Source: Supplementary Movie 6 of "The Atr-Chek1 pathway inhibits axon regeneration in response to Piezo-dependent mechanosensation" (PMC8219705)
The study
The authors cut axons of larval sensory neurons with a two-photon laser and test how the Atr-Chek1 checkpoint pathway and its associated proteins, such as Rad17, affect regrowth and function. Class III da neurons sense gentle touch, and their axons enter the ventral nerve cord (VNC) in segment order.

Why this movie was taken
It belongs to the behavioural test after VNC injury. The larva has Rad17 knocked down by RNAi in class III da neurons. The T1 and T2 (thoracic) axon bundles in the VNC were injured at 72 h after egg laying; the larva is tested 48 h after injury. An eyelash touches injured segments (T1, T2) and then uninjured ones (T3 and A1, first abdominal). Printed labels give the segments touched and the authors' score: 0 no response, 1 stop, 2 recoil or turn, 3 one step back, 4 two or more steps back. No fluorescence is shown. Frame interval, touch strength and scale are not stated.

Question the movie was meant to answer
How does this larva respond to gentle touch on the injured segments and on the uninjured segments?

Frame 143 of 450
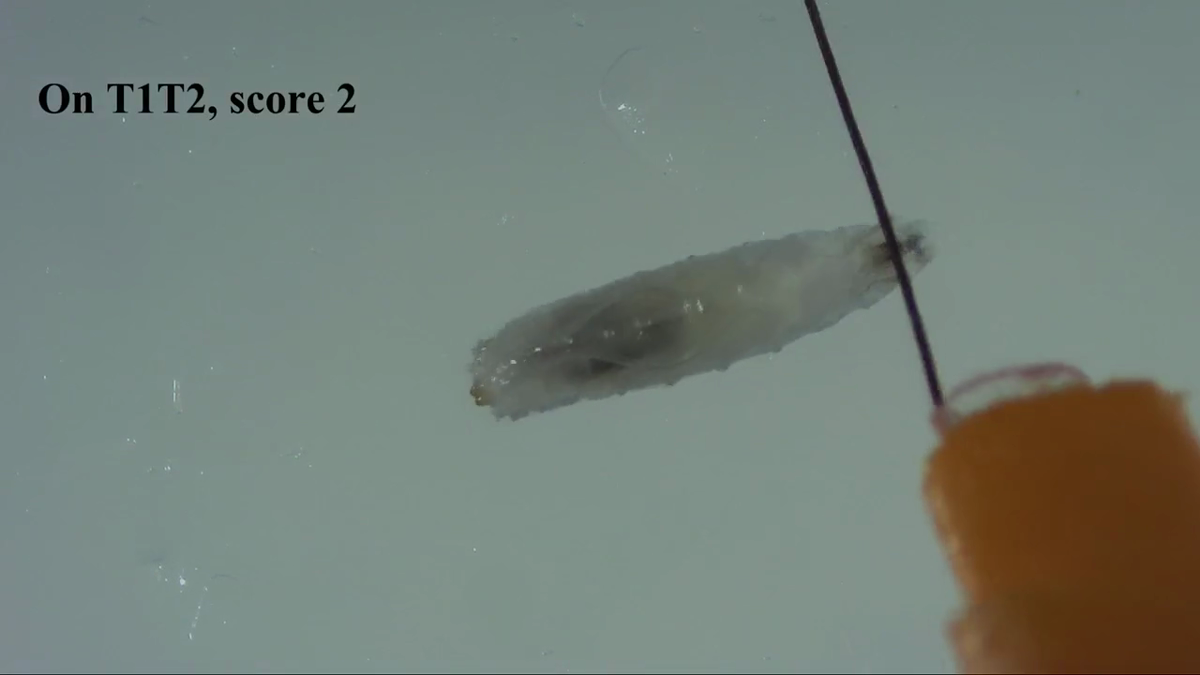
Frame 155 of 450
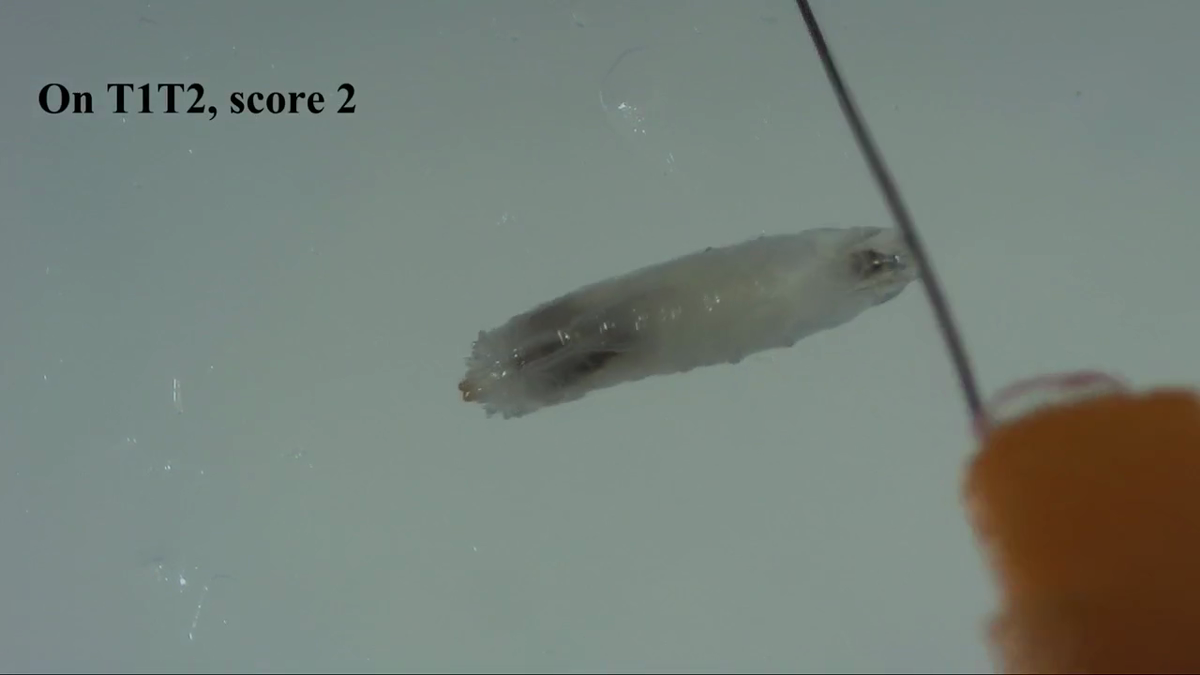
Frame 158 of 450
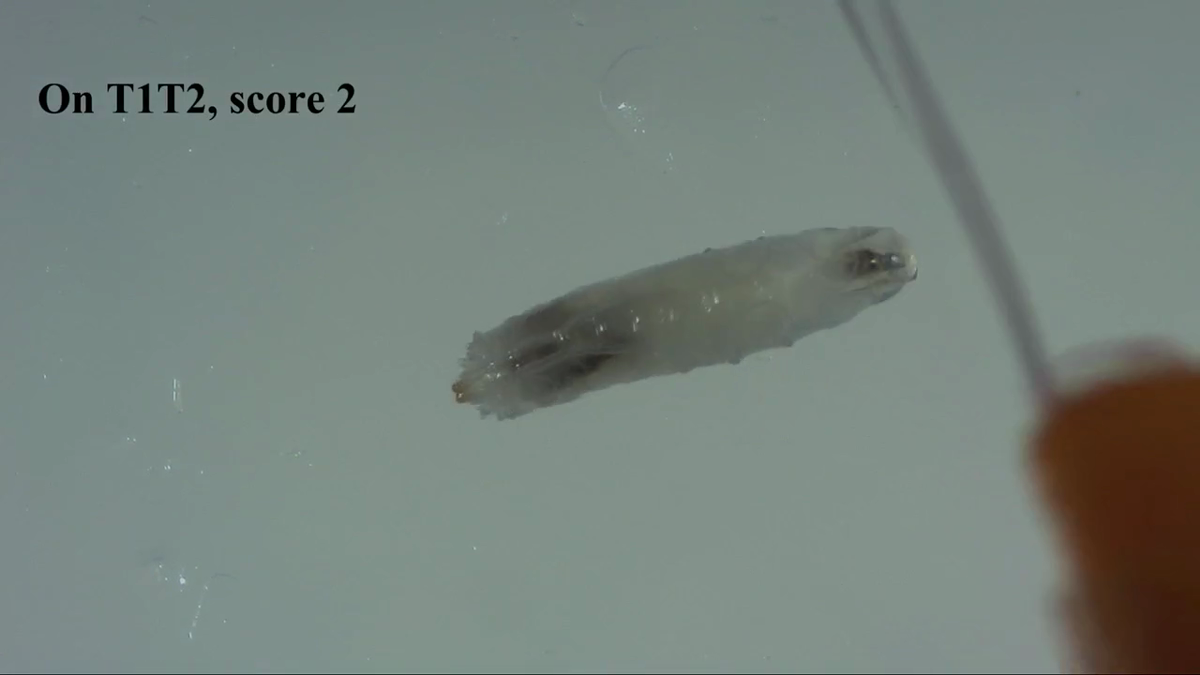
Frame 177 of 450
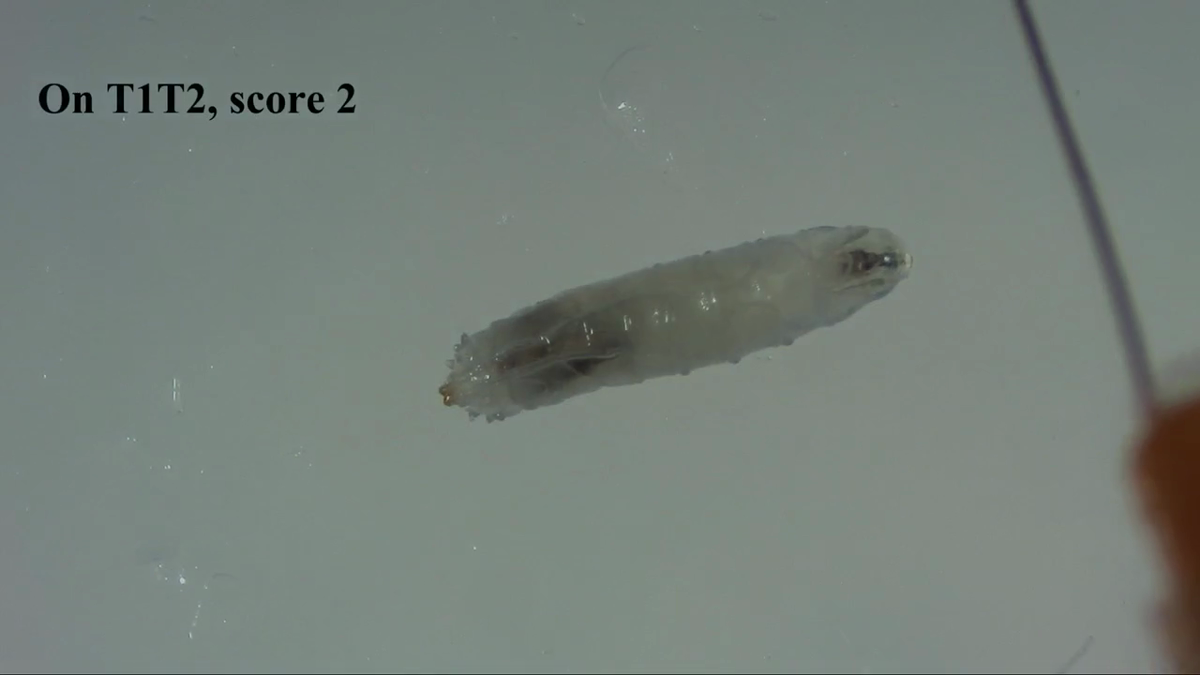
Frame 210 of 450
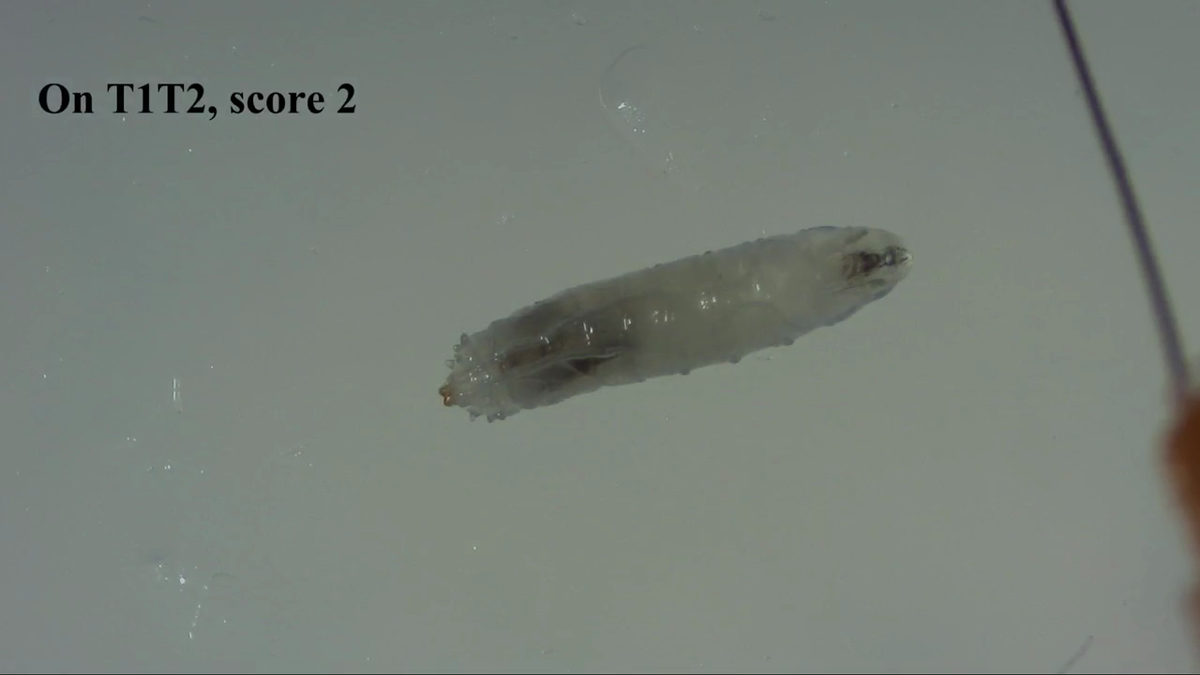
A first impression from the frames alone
Two responses scored 2 look like different motor outputs: whole-body slip back versus front-end folding. Seen: after the hair lay over the head and probably T1, head and tail both shifted rearward by a modest, similar amount with little net shortening and no clear accordion folds. After T3/A1 touch the head pulled back by nearly a quarter of body length, the anterior segments folded and the tail moved much less. Inference: the T1/T2 input may be weaker or wired differently after injury, may arrive by head sensory nerves, or may normally recruit a different program for an anterior touch site. Force, site and stride phase were not matched, so injury is only one explanation. The ordinal score hides the difference.

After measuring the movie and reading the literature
Two touches, one score, differently shaped recoils
Two touches given the same score did make this fly larva recoil in different shapes, but across four films (7 recoils) the shape did not follow touch site or injury, and the two recoils in which the tail also slid back were the ones that interrupted a crawling step.

First, what is missing: no film shows an uninjured larva, touch force is unknown, and nobody varied the phase of the crawling step. Cause is therefore untested.

A crawling larva touched near the head stops, pulls back its front, turns, or steps backward; the authors rank this 0 to 4. In this injured Rad17-knockdown larva the injured (T1/T2) and uninjured (T3/A1) touches both received a 2, yet the recoils differ. After T1/T2 touch head and tail both ended 42 px back, length unchanged at 487 px. After T3/A1 touch the head retreated 119 px, the tail 30, and the body shortened from 518 to 429 px with front folds. The T1/T2 numbers depend on the start frame: from frame 142 they are 25 and 20 px. Drift is too small to matter.

'Whole-body slip' is the wrong description. Mid-body highlights moved only 4-10 px while both ends retreated: the rear lengthened as the front shortened. The tail had just been carried 103 px forward and turned back as the head withdrew; before the T3/A1 recoil it had stopped.

Site does not decide the form. I measured 7 recoils in 4 films. Two had a tail shift at least 0.8 of the head shift: this T1/T2 trial, and a T3/A1 trial on uninjured segments of a mus101 larva (Movie 3; tail 86, head 108 px). In both the tail reversed straight out of a forward advance. The other five, two at T1/T2 and three at T3/A1, had ratios of 0.14-0.26, with the tail already stopped or paused. So injury, Rad17 and site are not needed for the both-ends form.

Some results sit badly with a simple phase rule. In Movie 5 the tail paused for only about four frames before a low-ratio recoil. In Movie 4 the tail had advanced 86 px shortly before a recoil that returned only 9. In Movies 3 and 5 the tail began to retreat before the main head withdrawal, whereas in this movie the head led. Two low-ratio recoils include bends. The grouping was made after seeing the data. Weaker touch or weaker regained input may still explain the smaller head withdrawal at T1/T2.

The paper openly defines score 2 as 'recoil or turn' and draws both (Supplementary Fig. 6b); Fig. 4 and Supplementary Fig. 6c-f give scores only. Front contraction after touch is known in wild type (PMC3514245), and head and head-and-tail retraction are already separate classes (PMC11775277). What remains as new is a stride-phase hint, 2 of 2 against 5 of 5, worth a calibrated test but not a conclusion.

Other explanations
1. Weaker stimulus or weaker regenerated input at T1/T2 (about 15%). For: responses are graded with contact area; the T1/T2 head withdrawal is about a third of the T3/A1 one (42 against 119 px). Against: a weak drive alone does not explain the larger tail shift (42 against 30), and Movie 3 gives the both-ends form with a large head shift (108). Force cannot be measured.
2. Normal site-specific motor program (about 7%). For: anterior and posterior Wave neurons drive opposite crawling directions (PMC12463391, abstract only). Against: both forms follow T3/A1 touch (Movies 3 and 6) and both follow T1/T2 touch (Movies 6 and 4).
3. Injury or Rad17 knockdown changes the output (about 4%). Against: the both-ends form also follows touch on uninjured segments of a non-Rad17 larva (Movie 3), and injured segments give folding in Movie 4. All filmed larvae were injured somewhere; no uninjured larva is shown.
4. Head sensory nerves drive the T1/T2 response (about 5%). For: hair lies near the pseudocephalon. Against: similar placement scores 0 in 4 of 5 other movies.
5. Mechanical push by the hair (about 4%). Against: at T1/T2, frames 151-156, the hair stays put or moves headward while the larva retreats. For: at T3/A1 the hair moves rearward after about 411 as the tail makes its late shift, so drag on the tail there is not excluded; the head had by then moved about 80 px.

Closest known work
Nearest: PMC3514245 (opened by passages): wild-type touch on the front gives quick withdrawal by contracting anterior segments, hesitation, head swings, sometimes reverse waves; stimulus force affects the navigation pattern. Same as the folding recoil; differs in giving no tail displacement or stride phase in the passages read.
PMC8219705 (source, passages and figures): same assay; pools recoil and turn, no kinematics.
PMC11775277 (opened by passages): separates Hunch (head retraction), Stop, Back-up and Head-and-Tail (both ends retract, a hunch from both sides). Here both ends move rearward instead, with little or no net shortening; stimuli differ (air puff, optogenetics).
PMC7605633 (opened by passages): eyelash-evoked backward waves need class III neurons and MDN; counts waves, not recoil form.
PMC12463391 (abstract only): segment-specific Wave neurons.
Left as new: only the suggestion that tail rebound in a touch recoil depends on stride phase.

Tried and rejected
Rigid whole-body slip: rejected by the near-still mid-body. Drift: small against the shifts. Site or injury as the rule: rejected by Movies 3 and 4. Hair push at T1/T2: rejected. Failed measurement: highlight tracking in the front of T3/A1 (start 430, 480), where the hair locks the tracker and steps are capped; only the ends are used there. T1/T2 scored 0 in Movies 1, 2, 3 and 5, so the same-score pair cannot be tested in them. Movie 2 (turn) and Movie 1 (score 3) were viewed, not measured. The a check method was run on Movie 6 T1/T2 as a known case and returned the same values as a check within 2 px at the frames used.

